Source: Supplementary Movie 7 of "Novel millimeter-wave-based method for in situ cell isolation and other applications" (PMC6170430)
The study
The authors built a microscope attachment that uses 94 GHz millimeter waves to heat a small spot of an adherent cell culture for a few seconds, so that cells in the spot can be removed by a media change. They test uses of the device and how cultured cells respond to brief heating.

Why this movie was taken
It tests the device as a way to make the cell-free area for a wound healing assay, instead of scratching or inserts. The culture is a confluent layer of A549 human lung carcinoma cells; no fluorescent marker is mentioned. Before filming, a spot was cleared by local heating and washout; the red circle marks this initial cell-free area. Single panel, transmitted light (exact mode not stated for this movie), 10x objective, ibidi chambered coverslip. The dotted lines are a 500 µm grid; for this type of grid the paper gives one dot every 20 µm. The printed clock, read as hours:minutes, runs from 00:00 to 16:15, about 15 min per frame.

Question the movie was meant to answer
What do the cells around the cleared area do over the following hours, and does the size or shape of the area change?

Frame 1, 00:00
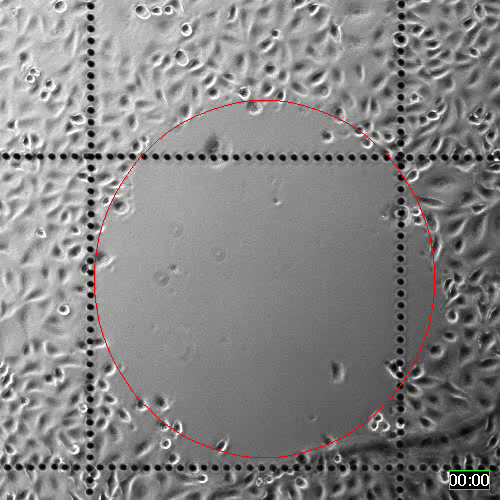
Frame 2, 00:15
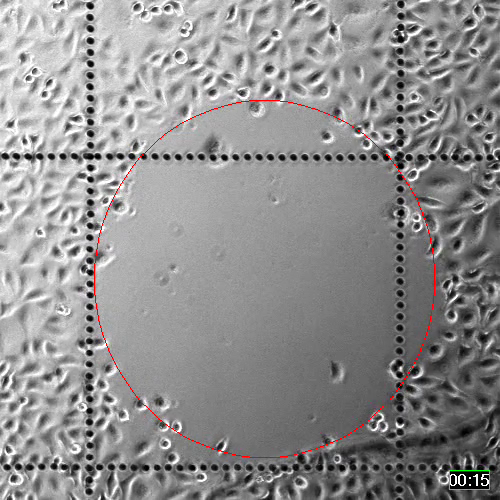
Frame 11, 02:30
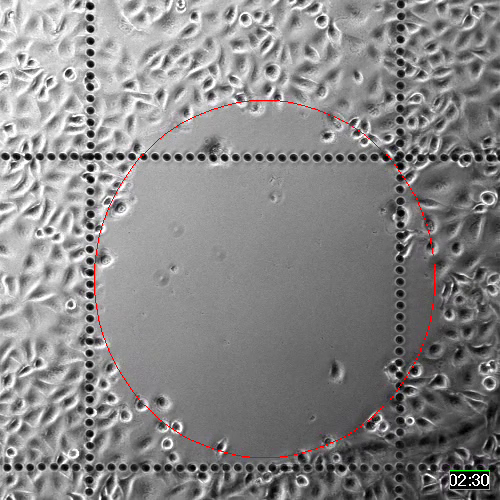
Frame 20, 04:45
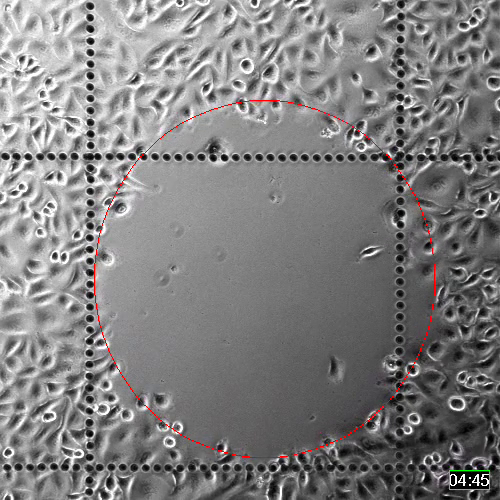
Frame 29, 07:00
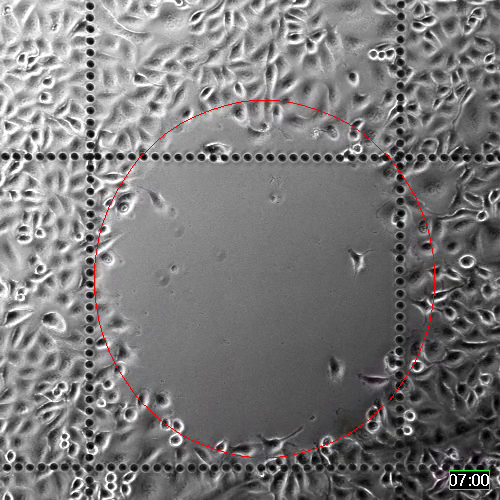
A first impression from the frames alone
A cell left inside the heated, washed spot sits almost motionless for 15 h, then rounds and divides. Seen: the cell barely moves, is approached by an elongated cell from the lower right margin by about 07:45 and lies close to it for hours, then rounds by about 15:30, pinches at 16:00 and is a pair at 16:15. Established: heat stress can delay cell cycle progression, and survivors can later resume. Inference: it may have had a sublethal dose with a long delay, or have settled there after washout. The long closeness to a healthy neighbour before division also allows a contact-dependent recovery, though one cell cannot show it.

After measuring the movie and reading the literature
Stray cell in cleared spot finally divides
One of two stray cells left in a heat-cleared hole in a lung cancer cell layer hardly moves for 15 hours and then splits in two; it is most simply a healthy floating cell that settled there after the wash, but where it came from was not filmed.

When a patch of cells is cleared by brief heating and rinsing, a few single cells often remain. Is one of them a heat survivor that slowly recovered, or just a stray? The deciding evidence, film from before the wash or a heat-damage marker, does not exist for this spot. Movie 6 shows a different gap with no residual cell. So origin stays inferred.

What is seen is one cell. Two residual bodies lie inside the circle at frame 1, and one of the two divides. It sits 99 µm inside the rim and can be followed without a break: round at 15:30, pinched at 16:00, a pair at 16:15, with the elongated neighbour still separate beside it. Its nucleus ended 12 µm from its start after 15 h. By whole-cell tracking it moved 9 µm, against 55 µm in about 12 h for a single comparison cell, which had crawled in from the rim and so is not a matched control. The field is stable and no frame repeats.

It was not inert. Its outline grew from about 800-885 to 1,230-1,310 µm², mostly by frames 23-25, when the nearest object was still about 50 µm away. Spreading therefore began without contact, against contact-dependent recovery. Clearer protrusions did come as the neighbour drew near, and an effect on division is untested.

A delay is not demonstrated. Its birth time is unknown, and 15 h fits inside an A549 cycle of about 22 h (general knowledge; no source found). Another cell in the gap rounded and paired in the same two frames.

The authors give a plainer account for this line and procedure: remaining single cells are floaters that settled after the washout (Fig. 5 legend). Single cells also appear in cleared areas in Supplementary Fig. 2 and Fig. 9. They say cells heated to 50 °C detach and never divided; sampled Movie 8 frames, in another cell line, agree.

Against that account: the cell was already attached at time zero; my search of the bare area found no settling event in 65 frame steps, though without a positive control; it was less motile than the comparison cell; and the other residual body rounded by about 9 h and never split. I therefore put a settled floater at about 60%, an unheated or barely heated resident at 18%, and heat delay at 15%. Transient heat arrest is known in other cells (PMC6664773).

Verdict: the observation is right for this one cell; the heat-delay and contact readings are unsupported rather than excluded; and residual single cells are already explained by the authors.

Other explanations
1. Unheated or barely heated resident that resisted washing, with no real delay (about 18%). For: attached at frame 1; no settling seen. Against: 99 µm inside the rim while virtually all neighbours were removed.
2. Sublethal heat with cell-cycle delay, then recovery (about 15%). For: low motility and compact shape at first; the second body rounded and stayed round, so some remaining cells may be damaged; transient heat arrest exists (PMC6664773, S-phase rise 2 h after 43 °C for 45 min, gone by 18 h). Against: no temperature, marker or birth time; 15 h is within one cycle; the authors say 50 °C-heated cells never divided.
3. Recovery helped by neighbour contact (about 3%). Against: area had risen about 40-50% by frames 23-25 with the nearest object 50 µm away; contact preceded division by 7.5 h; 1 cell. A later effect of contact on division itself is untested, and the clearest protrusions appear from frames 29-31 on, when the neighbour was 20-11 µm away.
4. Dividing cell is the later-arriving neighbour: excluded by frames 62-66.
5. Drift or splice: excluded.
6. Death rather than mitosis, or other (about 4%): a pinch then two similar bodies within 45 min argue against, but daughters were not followed.

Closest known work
PMC6170430 (source, opened): same line, device and residual single cells, explained as settled floaters, and a next-day image. Left as new: only that 1 of 2 such bodies in one movie is followed to division.
PMC6664773 (opened, passages): transient S-phase arrest after 43 °C for 45 min in mouse spermatogonial stem cells, resolved by 18 h; same idea of heat delay, but a population with known dose and controls.
PMC6170572 (opened, passages): review of anastasis, recovery and proliferation after death stimuli; here no dying morphology is seen in the dividing cell.
PMC5655817 (search listing only, not opened): Q&A on anastasis.
Nine searches found no paper on residual cells in heat-cleared wound assays; a weak negative, since the search matches titles and abstracts.

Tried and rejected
Neighbour swap, drift and repeated frames. Movie 6 as pre-heating footage of this spot: rejected on gap outline and grid position. Three faint marks sit at about the same field position in both movies although the grid does not, so likely optical dirt (by eye). First footprint segmentation flooded the frame and the next script returned nothing; redone. Round bright objects rose from 0-1 to about 9-17 per frame, but contrast changes and dead round cells are included, so this was not used as a mitotic rate. The isolated comparison cell was checked as a possible settler and rejected: it crawled in from the rim. Search for settling events: none, no positive control. A source for A549 cycle length was not found.

